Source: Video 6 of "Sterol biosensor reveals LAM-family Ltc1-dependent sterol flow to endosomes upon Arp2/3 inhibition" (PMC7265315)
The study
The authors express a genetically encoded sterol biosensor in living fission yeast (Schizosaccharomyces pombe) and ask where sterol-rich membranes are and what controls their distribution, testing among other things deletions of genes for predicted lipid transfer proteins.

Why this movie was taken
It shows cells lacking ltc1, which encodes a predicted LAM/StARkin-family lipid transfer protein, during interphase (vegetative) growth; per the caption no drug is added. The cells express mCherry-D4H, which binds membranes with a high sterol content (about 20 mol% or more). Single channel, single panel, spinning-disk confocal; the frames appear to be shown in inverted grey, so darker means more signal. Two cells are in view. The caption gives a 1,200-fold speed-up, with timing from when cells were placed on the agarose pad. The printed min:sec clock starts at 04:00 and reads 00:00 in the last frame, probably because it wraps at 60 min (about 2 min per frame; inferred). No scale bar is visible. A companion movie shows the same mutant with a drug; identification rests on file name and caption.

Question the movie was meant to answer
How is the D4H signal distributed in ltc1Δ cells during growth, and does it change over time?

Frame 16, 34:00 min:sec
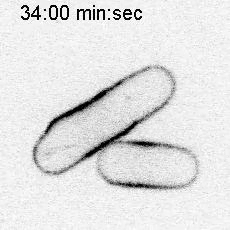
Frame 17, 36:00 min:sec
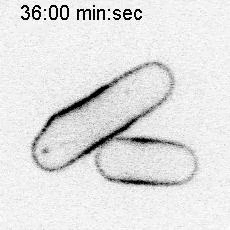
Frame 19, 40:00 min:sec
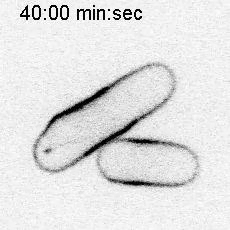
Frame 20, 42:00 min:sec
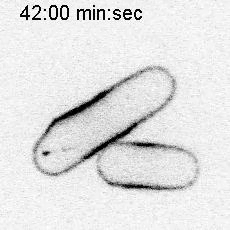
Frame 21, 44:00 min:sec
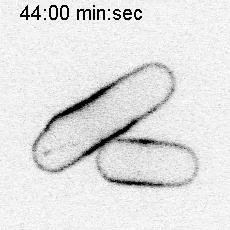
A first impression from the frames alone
Long-lived thin sterol-positive line runs obliquely and points at the sterol-rich flank. Seen: a faint line appears at 34:00 and is detectable to the end, at times broken. It is tilted relative to the long axis, and its extension meets the neighbour-facing flank zone near the contact. In the last close-up it can be traced some way in that direction, though contact with the flank is not resolved. Inference: it could be a tubule or deep sheet drawn from the sterol-rich plasma membrane, an endosomal tubule on a microtubule, or a row of vesicles on a track. A thread linking the flank to a polar compartment would be an unusual sterol carrier in fission yeast. Reported transient invaginations in budding yeast lacking Lam2/4 under Arp2/3 inhibition offer a precedent, but this line persists for at least 26 minutes.

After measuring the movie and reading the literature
Sterol thread is probably the paper's known invagination
In one of two yeast cells a thin sterol-positive thread appears and lasts about 26 minutes, but the movie filed as "untreated" is probably the drug-treated one, in which the paper already reports such inward folds of the cell surface.

What cannot be tested here should come first: there is no z-stack, no membrane dye, no tubulin label and no record of which drug, if any, this file's cells received.

The thread itself is real, in one of two cells. After drift correction, contrast along one oblique line is at or below about +1 grey level in frames 1-14, borderline in 15, and about +8 to +14 in each of frames 16-29 if a one-pixel sideways shift is allowed; without it two frames are weak. An unguided search also finds it late and not early. It is visible for 25-30 pixels and fades before the flank. It is collinear with a blinking polar dot. Neither junction is resolved.

Its meaning depends on the experiment. Two of the six movies I looked at do not match their captions: the Video 7 file is a two-colour clip with a one-second clock, and the Video 5 file is a single-channel two-minute series. A rotation would make this file the CK-666-treated ltc1 deletion movie. Both cells here lengthen by only about 2-3% in 56 minutes, against 20-24% per hour in two wild-type cells and 9-16% in the Video 5 upper cell. The paper reports normal growth of the mutant. Against this, the dividing cell in the Video 5 file has bright poles, unlike the published mutant, and an area-based growth measure, which I distrust, gave 9% for the long cell here. I put the mislabelling at about 75%.

In CK-666-treated ltc1 deletion cells the paper reports this class of structure: elongated D4H signals connected to the plasma membrane, with 22 of 32 correlative-microscopy signals being tubes or sheets. Figure 7A shows a thread ending in a knob, Figure 5B a dot with an oblique thread, in treated cells only. So the first reader's "tubule or deep sheet drawn from the plasma membrane" is the best reading, but as the paper's own result. A microtubule-bound tubule is less likely but untested in this mutant; a cortical groove cannot be excluded.

No like thread was seen in the other four single-channel movies. Budding yeast lam2 lam4 deletion cells with CK-666 form transient invaginations, which their authors compare to this paper.

What remains is the onset and 26-minute persistence of one thread in one cell. If the label is right, an undrugged thread would be new; I give that one in ten. Any claim resting on "no drug" should wait for the authors to confirm the files.

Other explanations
(1) The file is correctly labelled and an untreated ltc1 deletion cell made a rare stable invagination: about 10-15%. For: file name and caption, V5 lower cell's bright poles. Against: mismatched file set, little growth, clean untreated panels. 
(2) Endosomal tubule or vesicle row on a microtubule: about 10%. For: near-axial course, breaks, blinking collinear dot; microtubules in Fig S1G run near-axially too. Against: same place for 26 min at 2-min sampling; MBC did not change D4H distribution, but only in wild type (Fig S1G). Untested here. 
(3) Groove or enlarged eisosome on the top or bottom cortex: about 10%, overlapping with the best explanation because the paper puts the invaginations at eisosomes (Fig 7D). Not excludable without z. 
(4) Scan-line, compression or drift artefact: under 3%; oblique, cell-fixed, absent in the first 14 frames and in the neighbour. 
(5) Sterol carrier linking flank to polar compartment: under 5%; neither junction is resolved and no cargo movement was seen.

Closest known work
Nearest: PMC7265315 (opened, source): same organism, mutant and probe; elongated PM-connected D4H invaginations under CK-666. Left as new: only the onset and lifetime of one thread in one cell. PMC12705765 (opened, passages): budding yeast lam2 lam4 deletion + CK-666 gives transient PM invaginations that its authors call reminiscent of the source paper; differs in species and lifetime. PMC10470819 (opened, passages): Cryptococcus ysp2 deletion, excess PM ergosterol with PM and wall invaginations without an Arp2/3 drug; differs in species, host-like conditions and wall involvement. PMC4594602 (not opened, abstract only): elongated endocytic invaginations in a yeast dynamin mutant.

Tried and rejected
Interior-area major axis as growth measure: it gave 166.6 to 181.0 px (+9%) for the long V6 cell, against my no-growth reading; rejected because the threshold leaks through the faint poles and the rim fits (+2 to +3%) agree with each other. Capsule fit failed for the short V6 cell and for V2 when the rim vanishes. V2 (wild type + CK-666) lengths in a check are flat early (102.9 to 103.9 px by frame 11) but cover only 20 min and the right cell is erratic, so it is a weak drug control. Tip/side ratio as a genotype test: does not separate V1 from V6 cleanly; the short cell's left-pole value is contaminated by its neighbour. The V5 edge-cell line hit was checked in enlarged frames and is rim.

